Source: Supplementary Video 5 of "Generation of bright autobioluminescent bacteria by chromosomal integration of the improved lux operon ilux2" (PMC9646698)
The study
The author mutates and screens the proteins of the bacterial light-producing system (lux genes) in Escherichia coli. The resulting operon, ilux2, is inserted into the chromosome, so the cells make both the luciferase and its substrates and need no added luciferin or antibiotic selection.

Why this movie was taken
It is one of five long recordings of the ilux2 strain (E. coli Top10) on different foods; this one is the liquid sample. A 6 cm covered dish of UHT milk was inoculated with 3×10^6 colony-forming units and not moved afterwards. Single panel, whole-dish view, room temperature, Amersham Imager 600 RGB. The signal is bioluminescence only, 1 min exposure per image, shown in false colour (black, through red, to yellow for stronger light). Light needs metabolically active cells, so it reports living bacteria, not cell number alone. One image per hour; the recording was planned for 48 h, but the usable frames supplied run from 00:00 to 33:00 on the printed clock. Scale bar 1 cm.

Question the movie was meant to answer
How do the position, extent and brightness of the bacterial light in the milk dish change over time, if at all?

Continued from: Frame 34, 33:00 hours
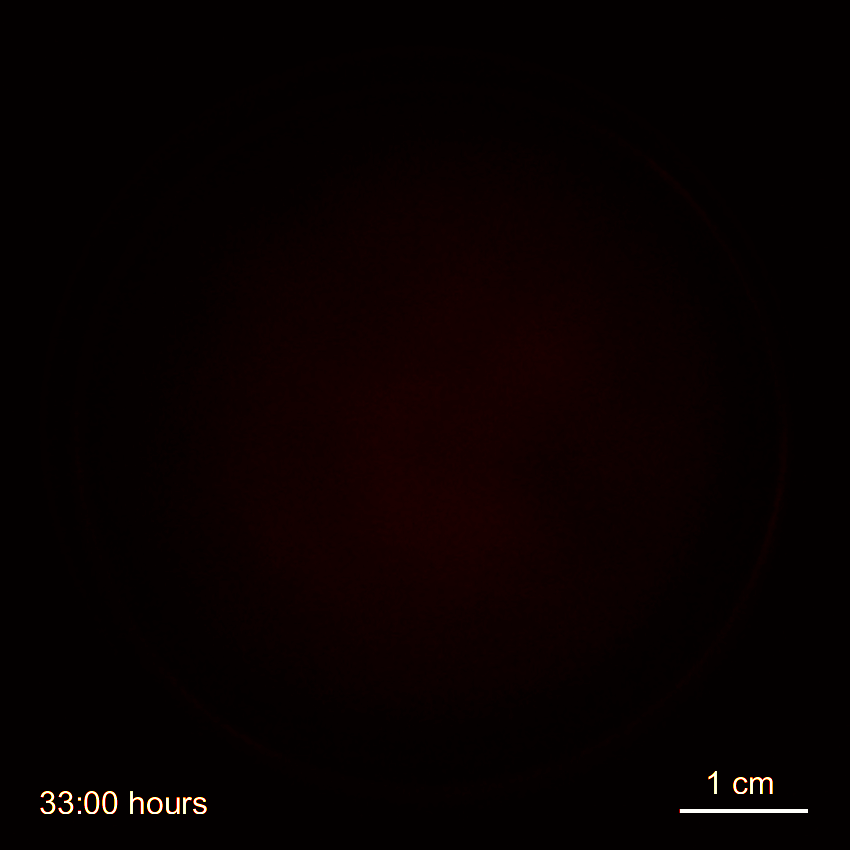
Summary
The ilux2 bacteria make their own light: LuxAB uses oxygen to oxidise FMNH2 and a fatty aldehyde that the cells renew with ATP and NADPH. The glow therefore reports active cells and their energy and oxygen supply together. At 00:00 the inoculum glowed in a patch about 1.7 cm across. By 01:00 flow, probably convection, had carried cells to the wall, too fast for growth or random swimming. Until about 04:00 transport regrouped the cells while the centre dimmed. From 04:00 to 10:00 light rose in dense and sparse milk, at first by about 50% an hour and increasingly in place, as expected from division and perhaps higher output per cell. Crowded populations began dimming by 11:00, while others gained until 12:00 and the sparse pocket until 16:00. From 13:00 nearly the whole dish faded in place by about 15% an hour, whether dense or sparse, probably because oxygen, nutrients or reducing power ran short. Between 24:00 and 30:00 a modest recovery travelled from the pocket to the upper left, showing that dimmed cells were still alive. Light then fell to a faint, uneven glow by 33:00.

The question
The light changes strongly in position, extent and brightness. It spreads from a central patch to the wall within an hour (00:00 to 01:00), collects in shifting wall clusters (02:00 to 06:00), then fills most of the dish except a dark pocket right of centre. The total peaks at about 11:00, some seven times its 03:00 minimum, and fades steadily from 13:00. The recovery wave holds the total nearly level from 25:00 to 28:00. The file continues to 48:00: the glow shrinks to a small patch left of the pocket by about 39:00 and is barely above background from about 42:00. The movie answers this clearly for light. It answers only partly for the bacteria, because cell number, depth and output per cell cannot be separated in one dish.

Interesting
1. Flow may shape the population before growth does. The web at 01:00 and the persistent dark pocket suggest circulation that mixes the milk incompletely. In the companion movies on mashed potato and egg yolk, the same strain's light stays where it was placed. I am confident of transport, but less so of its cause. E. coli can form luminous aggregates in wells even without flagellar motors (PMC5990789), so a non-motile strain alone would not settle it; tracer beads in cell-free milk and controlled dish temperature would separate thermal convection from patterns made by cells.

2. Crowded cells dim first (11:00 to 12:00), while the sparse pocket gains light until 16:00. Local exhaustion of oxygen or nutrients is plausible, with moderate confidence; converging flow could also contribute. The later fade, equal in share for dense and sparse milk, is harder to explain by crowding. Oxygen microsensors, gentle aeration and a constitutive fluorescent marker that needs no oxygen would test this.

3. The recovery moves as a wave at about 5 mm an hour (24:00 to 30:00) through about two-thirds of the dish, after more than ten hours of decline. The wave is measured, but its cause is a guess: oxygen may return as respiration slows, cells may switch to acetate or peptides, or a product may spread between neighbours. Replicate dishes, oxygen imaging, metabolite measurements and mutants unable to use acetate would help. Plate counts from bright and dark milk would show whether dim cells survive.

